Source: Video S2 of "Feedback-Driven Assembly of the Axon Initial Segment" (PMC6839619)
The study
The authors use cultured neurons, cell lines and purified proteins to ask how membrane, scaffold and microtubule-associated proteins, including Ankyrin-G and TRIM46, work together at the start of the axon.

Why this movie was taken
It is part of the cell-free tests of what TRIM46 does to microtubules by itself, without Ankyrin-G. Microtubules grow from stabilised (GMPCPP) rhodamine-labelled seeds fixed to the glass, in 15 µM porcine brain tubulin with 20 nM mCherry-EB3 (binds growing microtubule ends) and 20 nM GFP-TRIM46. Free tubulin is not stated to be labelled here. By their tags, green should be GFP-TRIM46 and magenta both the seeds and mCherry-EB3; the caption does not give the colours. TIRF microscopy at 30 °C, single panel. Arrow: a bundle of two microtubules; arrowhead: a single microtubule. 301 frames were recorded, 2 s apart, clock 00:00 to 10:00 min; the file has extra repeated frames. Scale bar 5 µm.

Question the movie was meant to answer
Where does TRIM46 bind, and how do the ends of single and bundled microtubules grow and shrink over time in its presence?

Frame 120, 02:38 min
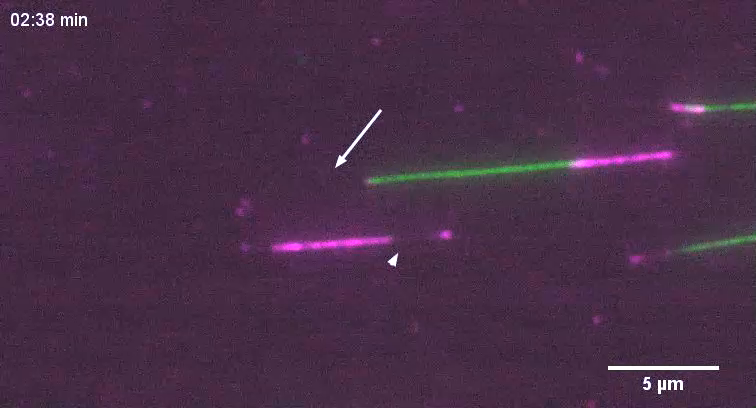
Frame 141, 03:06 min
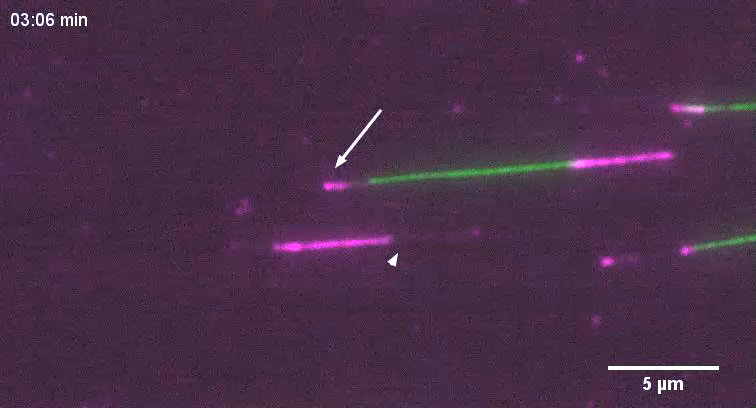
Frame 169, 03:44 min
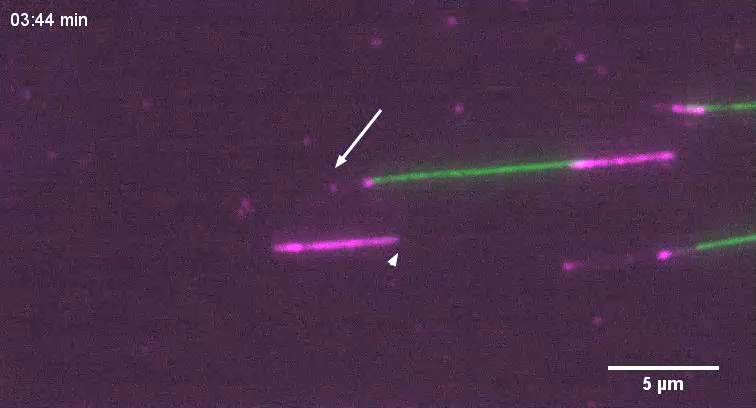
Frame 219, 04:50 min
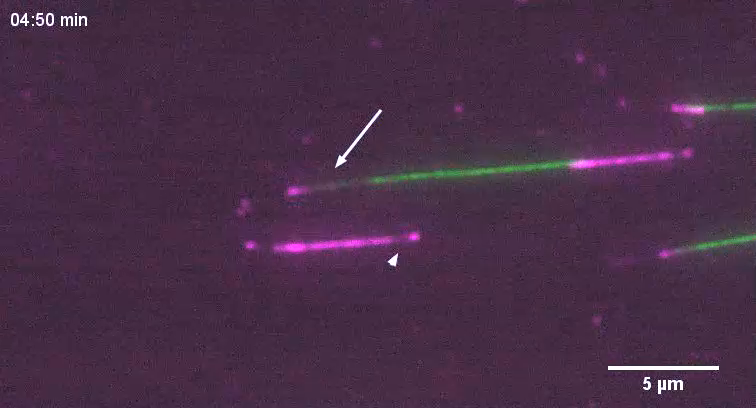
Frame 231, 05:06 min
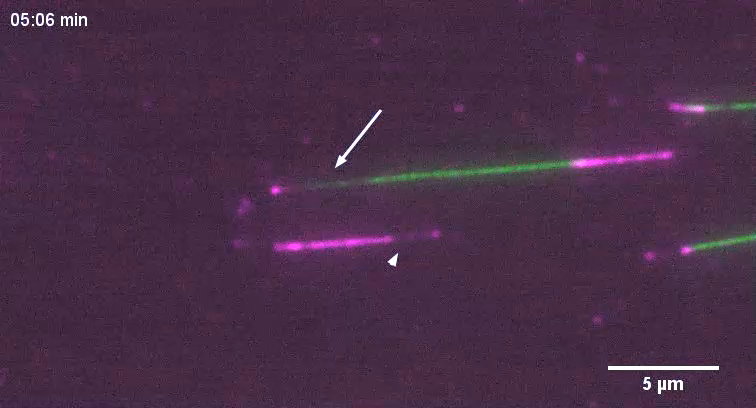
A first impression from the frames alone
Ends grow at full speed out of the dense coat while the coat stays unchanged. Seen: at 02:50 an EB3 spot lies inside the lower-right coat, and by 03:06 it has moved about 1 µm to just beyond the coat's edge (about 4 µm/min). The notes describe a similar inner spot in the arrowed coat from 09:28. The coat neither fades nor retreats outside these spots. Inference: a partner had shrunk under the coat, so dense TRIM46 remained where only one microtubule should be, unlike the weak coat, and did not slow regrowth. This points to cooperative or history-dependent retention, or to a concealed additional microtubule.

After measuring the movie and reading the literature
Microtubule tip emerges from a largely unchanged TRIM46 coat
In 2 of 17 regrowth events, one in each of two bundles, a growing microtubule end appears about 0.6–1.2 µm inside the dense TRIM46 coat and grows out at normal speed, while the coat around its starting stretch stays bright and only the outermost edge fades; whether hidden extra tubulin or held-on TRIM46 explains this cannot be told without labelled tubulin.

The deciding test is missing: tubulin is dark in this assay, so nobody can count microtubules under the coat, and the partner's shrinkage beneath it was not seen. What follows is a firm observation with an undecided cause.

TRIM46 needs at least two neighbouring microtubules to bind well. The first reader saw EB3-marked growing ends start inside the dense coat and leave it while the coat stayed. If only two microtubules are present, the stretch ahead of such an end should hold one and should lose its TRIM46.

Seen: of 17 comet starts at a dense-coat edge, 2 lie more than 0.5 µm inside, one in each bundle. In the lower-right bundle the end moves out at 4.2 µm/min from 02:50; in the arrowed bundle at 3.1 µm/min from about 09:24. Other ends measured grow at 2.9–4.1 µm/min, in line with the paper's finding of little effect on growth. Coat brightness is unchanged in the inner stretch in both events, for about 8–10 s and over 20 s. It is not unchanged at the rim: the outermost 0.3 µm loses about half its TRIM46 in both.

Untested: why. Coat just as bright was lost within seconds in one ordinary retreat of the arrowed bundle, which argues against brightness alone deciding what is kept. But that is one case among 11 retreats followed without selection; my earlier set of 37 fast collapses had been picked for being fast and cannot exclude slow loss. Indeed one rim stretch faded over about 30 s.

A static third EB3 spot at the arrowed coat edge, beside the two moving comets, hints at an extra end. Against this, automatic counting found no three-peak frame at that time, though it masked the outer comet for part of it, and the same spot appears at 500–512 s with no inner comet, so it may be a rescue scar. Deep in the coat no comets come from the seeds. A hidden lattice (about 45%) and retention of established TRIM46 on one microtubule (about 40%) are therefore close.

The source paper reports rescues inside coated bundles and plots the arrowed event without comment in Fig 5G. Only Fig 5 was opened; Fig S5 was not supplied. The nearest other paper opened, on MAP65 bundles, shows more rescue at unchanged growth speed and crosslinker exchange over tens of seconds. What is left as new is the coat measurement around two internal restarts: modest, and in need of labelled tubulin.

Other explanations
1. History-dependent TRIM46 retention on one remaining microtubule (about 40%). For: two growing ends at most times; dense coat stayed in nearly all retreats; delayed build-up in Fig 5I; edge loss can be slow (px 303–309, 27→13 over about 30 s), as slow unbinding would give. Against: the one density-matched retreat, whose coat age (about 150 s, extrapolated to before frame 1) is probably similar. In most other retreats the partner may simply have stopped at the edge, so they do not test retention.
2. Ordinary slow unbinding, unrelated to history (about 8%). The lower-right gap is only about 8–10 s. Against: the arrowed inner coat shows no decline for over 20 s, and weak coat goes within seconds.
3. Optical or display artefact (about 4%): unmixed, unsaturated, and offsets of 0.6–1.2 µm exceed blur; blur does affect the edge bins.
4. Inner comet is lattice repair, not an end (about 3%): it moves steadily and becomes the outgrowing end in 2 of 2.

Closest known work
Nearest opened: PMC6839619, the source paper: same bundle plotted, rescues inside the TRIM46 coat, near-unchanged growth rate. Left as new: coat intensity around ends that restart inside it (2 events).
PMC3578873, MAP65 bundles (opened by keyword): bundling raises rescue without changing growth or shrinkage speed, depolymerisation shortens as bundles age, link lifetime modelled; MAP65-1 FRAP half-time 25 s on parallel microtubules, so retention for about 20 s would not be exceptional for a crosslinker. Differs: other protein; no coat held beyond a regrowing end in passages read.
Search hits not opened: PMC8798045 (SSNA1), PMC7280784 (CLASP repair), PMC13229199 (EB1 at repair sites).

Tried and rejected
Green leak from EB3, repeated frames and saturation as causes: rejected. My first statement that every collapse took 2–10 s: withdrawn as evidence, because the search selected fast collapses; replaced by unselected follow-up of 11 episodes, which leaves a density-matched control of n=1. Third spot as proof of a third end: downgraded, not confirmed by automatic counting and present without an inner comet at 500–512 s. Seed brightness as a microtubule count: not run. Edge-band EB3 time course is mostly comets passing, so not decisive.

